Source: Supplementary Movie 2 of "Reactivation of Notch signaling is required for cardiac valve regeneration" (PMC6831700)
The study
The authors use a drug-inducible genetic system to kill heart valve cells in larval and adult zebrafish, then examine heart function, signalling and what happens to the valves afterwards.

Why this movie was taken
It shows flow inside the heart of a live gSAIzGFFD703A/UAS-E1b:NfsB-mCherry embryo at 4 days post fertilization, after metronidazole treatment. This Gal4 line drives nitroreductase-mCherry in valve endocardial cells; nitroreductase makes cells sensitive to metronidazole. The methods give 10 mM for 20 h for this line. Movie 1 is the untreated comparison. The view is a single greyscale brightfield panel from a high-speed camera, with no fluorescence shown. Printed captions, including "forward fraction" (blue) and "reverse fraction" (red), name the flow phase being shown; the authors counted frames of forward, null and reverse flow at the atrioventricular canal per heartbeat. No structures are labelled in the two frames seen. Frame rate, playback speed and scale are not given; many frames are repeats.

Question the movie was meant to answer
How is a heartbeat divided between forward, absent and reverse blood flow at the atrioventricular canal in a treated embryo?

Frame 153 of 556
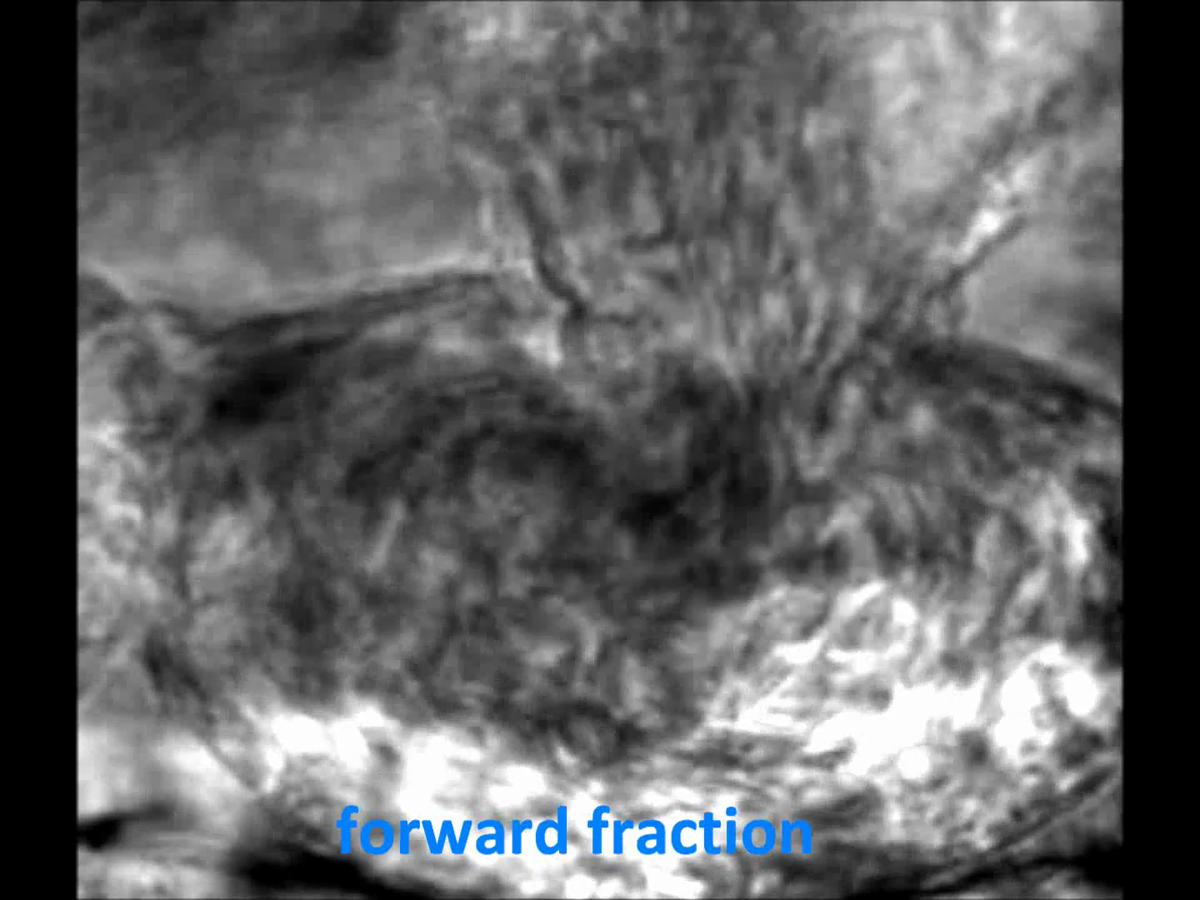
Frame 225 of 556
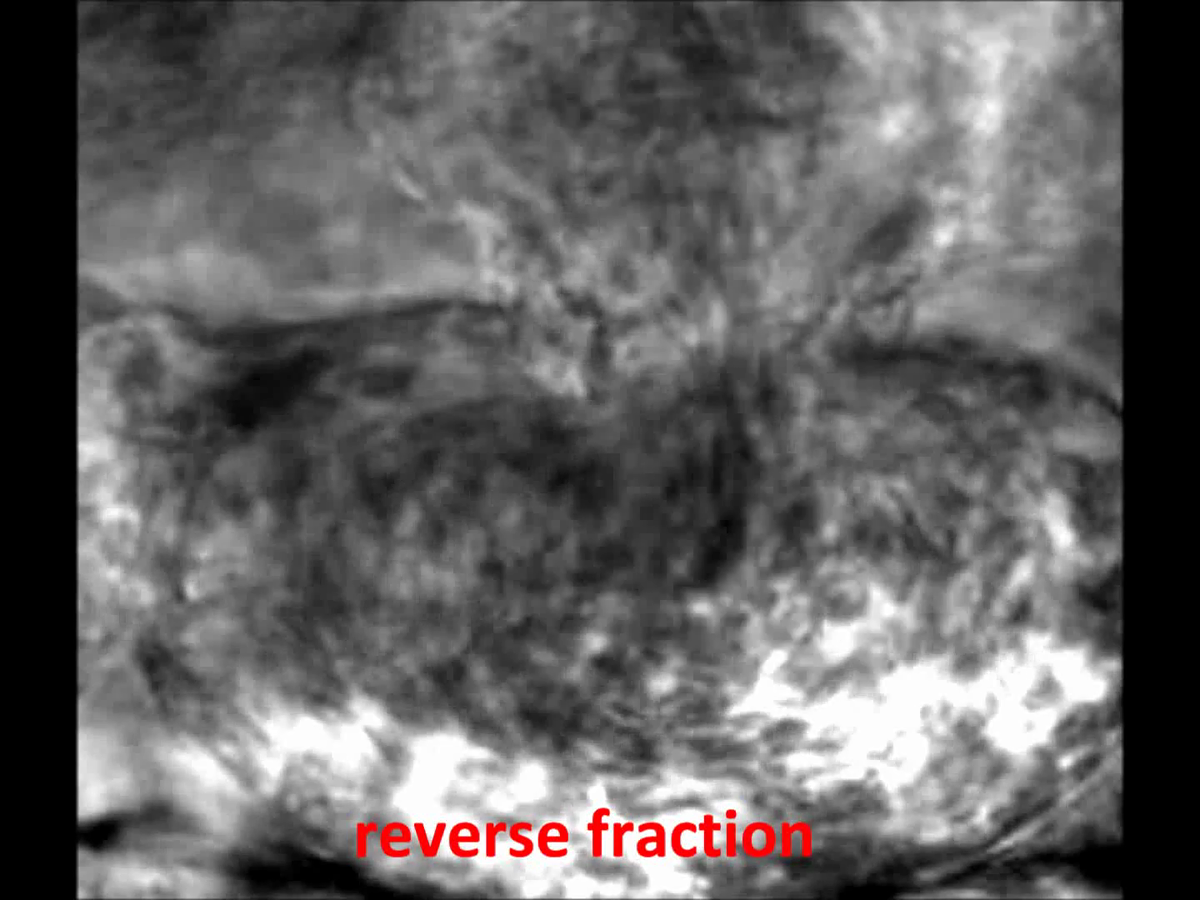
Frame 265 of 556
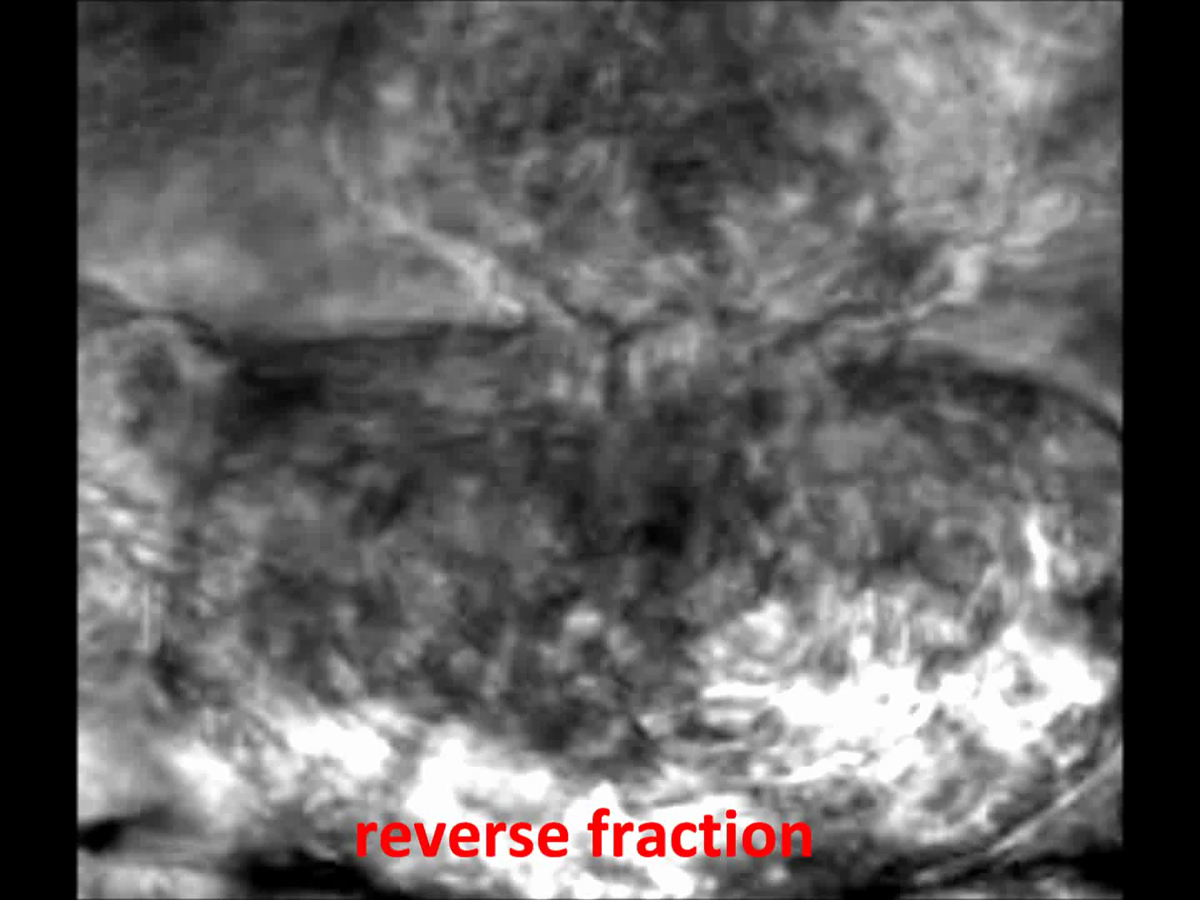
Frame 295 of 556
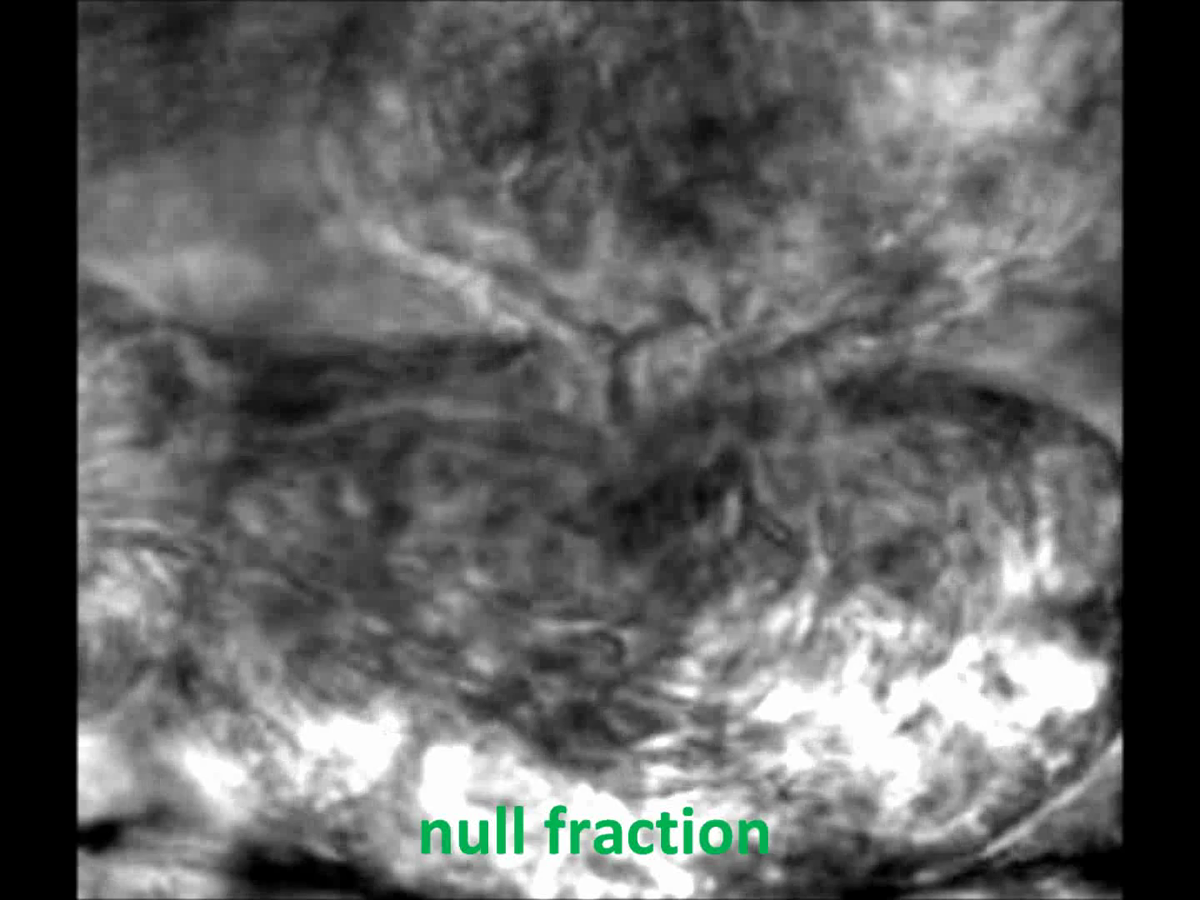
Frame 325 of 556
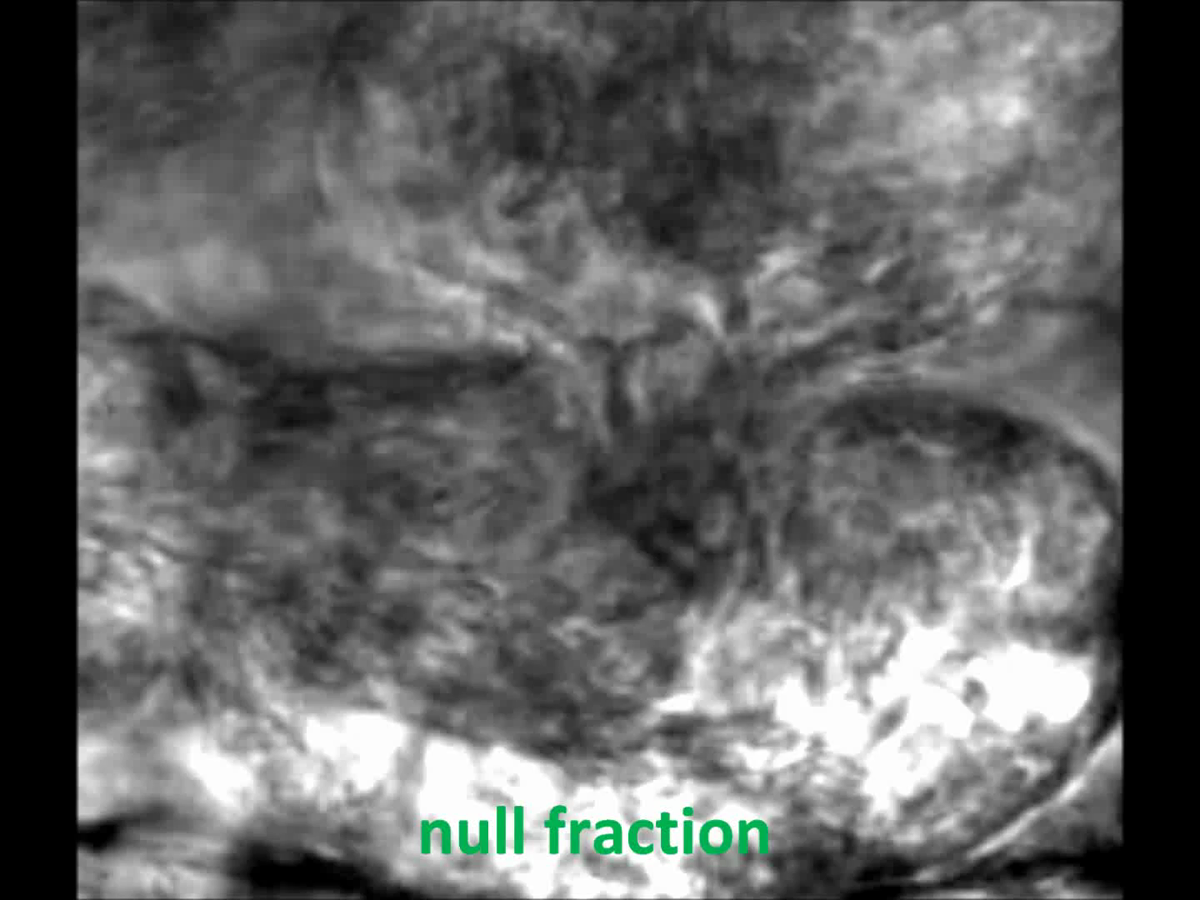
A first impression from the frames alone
Ventricle first empties backward, then both ways, before the canal stops leaking. Seen: streaks run from ventricle to atrium from about frame 182 while the outflow end is quiet. From about frame 245 blood also streams toward the outflow end, and the leak fades by about frame 279. Established: a competent valve should close early, so that pressure builds before ejection. Inference: closure is delayed rather than absent, and a sealed isovolumic phase is lost or shortened. The untreated movie also reverses, but for only 6% of its scored frames, so duration and overlap with ejection are the informative features. Loss of valve cells is a possible cause that one brightfield embryo cannot establish.

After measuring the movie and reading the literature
Leaky heart empties backward before pumping forward
In one filmed heartbeat of one drug-treated zebrafish embryo, blood ran back from the ventricle into the atrium before the ventricle started pumping out, and the back-leak was still running when outflow began; the one untreated embryo showed only slow drift before outflow and no fast back-leak during it.

This is one heartbeat of one treated embryo, compared with one beat of one untreated embryo. No drug-only movie, second beat or second treated fish is available, so cause and generality are untested.

A valve should shut before the ventricle pushes blood out. The first reader saw blood run backward, then both ways, then the leak stop. The pixels support the first two steps; the end of the leak is less certain.

With repeats removed, flow at the canal turns at file frame 182, just before the authors' caption changes at 189. For about 17 distinct frames the outflow end barely moves, while blood in mid-ventricle moves away from it. The ventricular lobe starts to shrink and the atrium widens in this interval. Fast outflow starts at about frame 245. In the next 5 of 5 frame pairs, streaks above the canal still move toward the atrium and blood at the far end moves toward the outflow. The upward direction held in 180 of 180 tests with changed boxes and filters, and the nearby wall moved the opposite way.

Several results weaken the story. In the throat itself only 138 of 180 tests were upward. By frames 268-285 direction is mixed. The middle of the reverse phase is too fast to read above the canal. Most important, the untreated embryo also shows slow upward canal drift with slow outflow drift just before ejection. What it lacks is a fast leak during ejection: 7 of 180 funnel tests were upward then, although its throat was ambiguous at 70 of 180.

The reader's explanation is therefore partly supported. A leaking canal fits, with atrial relaxation probably helping. Ejection is not clearly delayed: about 17 distinct frames from flow turning to outflow, against 15 untreated. A lost isovolumic phase is inference without pressure or volume. Delayed rather than absent closure is doubtful, since the authors caption a late reverse phase.

The paper reports and plots reverse fraction in Fig. 1 and Supplementary Fig. 3, n=8 per group; ejection and closure timing were not found in its text or Fig. 5. The nearest opened paper, PMC2773122, plots such backflow in young wild-type fish, and PMC3751826 ties it to ventricular contraction. What remains new is a timing detail in one embryo. By eye, the Fig. 1E and 1I thumbnails look exchanged.

Next: several beats of treated, drug-only and untreated siblings at a known frame rate, with canal and outflow measured together.

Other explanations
1. Atrial suction as sole driver: the atrial wall expands fast at 55-71, but the lobe top also turns at 55-60. The lobe patch also slides sideways, so shrinkage is read from one plane. 0.25.
2. Upward motion in the overlap is tissue, not blood: true for the below-canal region, which behaves alike in the untreated fish. Against it for the funnel: 180/180 upward at -4.5 px while the nearby wall moves +1.1 px. 0.1.
3. Ordinary timing or plane difference between two fish: the untreated slow drift at 60-65 supports a small normal version; no fast leak during its ejection (7/180). 0.25.
4. Drug effect, slower or weaker beat, or developmental delay rather than valve loss: not excluded. 0.25.
5. Loss of outflow-valve cells: the paper shows ablation at the bulbus as well in the other Gal4 line, which could alter outflow onset; untested. 0.15.
6. Splicing or repeats: removed, motion continuous; under 0.05.
Rivals 1, 3, 4 and 5 are not mutually exclusive.

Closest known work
Nearest opened: PMC2773122 (passages): defines retrograde flow fraction and plots forward, reverse and no-flow periods at the canal of wild-type fish at 36-58 hpf. Same kind of backflow; younger fish, no ablation; the passages I read do not compare it with outflow. PMC3751826 (passages): CFD with PIV; ventricular contraction causes canal backflow at 20-30 hpf, diminishing as valves form; same mechanism. PMC11346936 (passages): medaka canal backflow near the end of ventricular filling, attributed to missing valves. PMC6831700 (source, passages and figures): same embryo, reverse fraction only. PMC11095463 (not opened, search opening only): egr3-null fish lack leaflets and regurgitate. Left as new: only the timing of the leak against outflow in 1 ablation-line embryo, within 10 title-and-abstract searches.

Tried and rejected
Raw canal box velocity was dominated by static tissue (near zero at 197-276); replaced by local background removal and direction tests. Below-canal motion rejected as proof of leak during ejection, since the untreated fish shows it. My earlier wording that all throat pairs show the leak was withdrawn after the sensitivity test (138/180), and 'absent in the untreated movie' was narrowed because of its slow drift. The far-left outflow box gave low correlation; a wider box and texture change were used. No speeds or milliseconds: scale and frame rate are not given. Late reverse phase (443 onward) not tested.

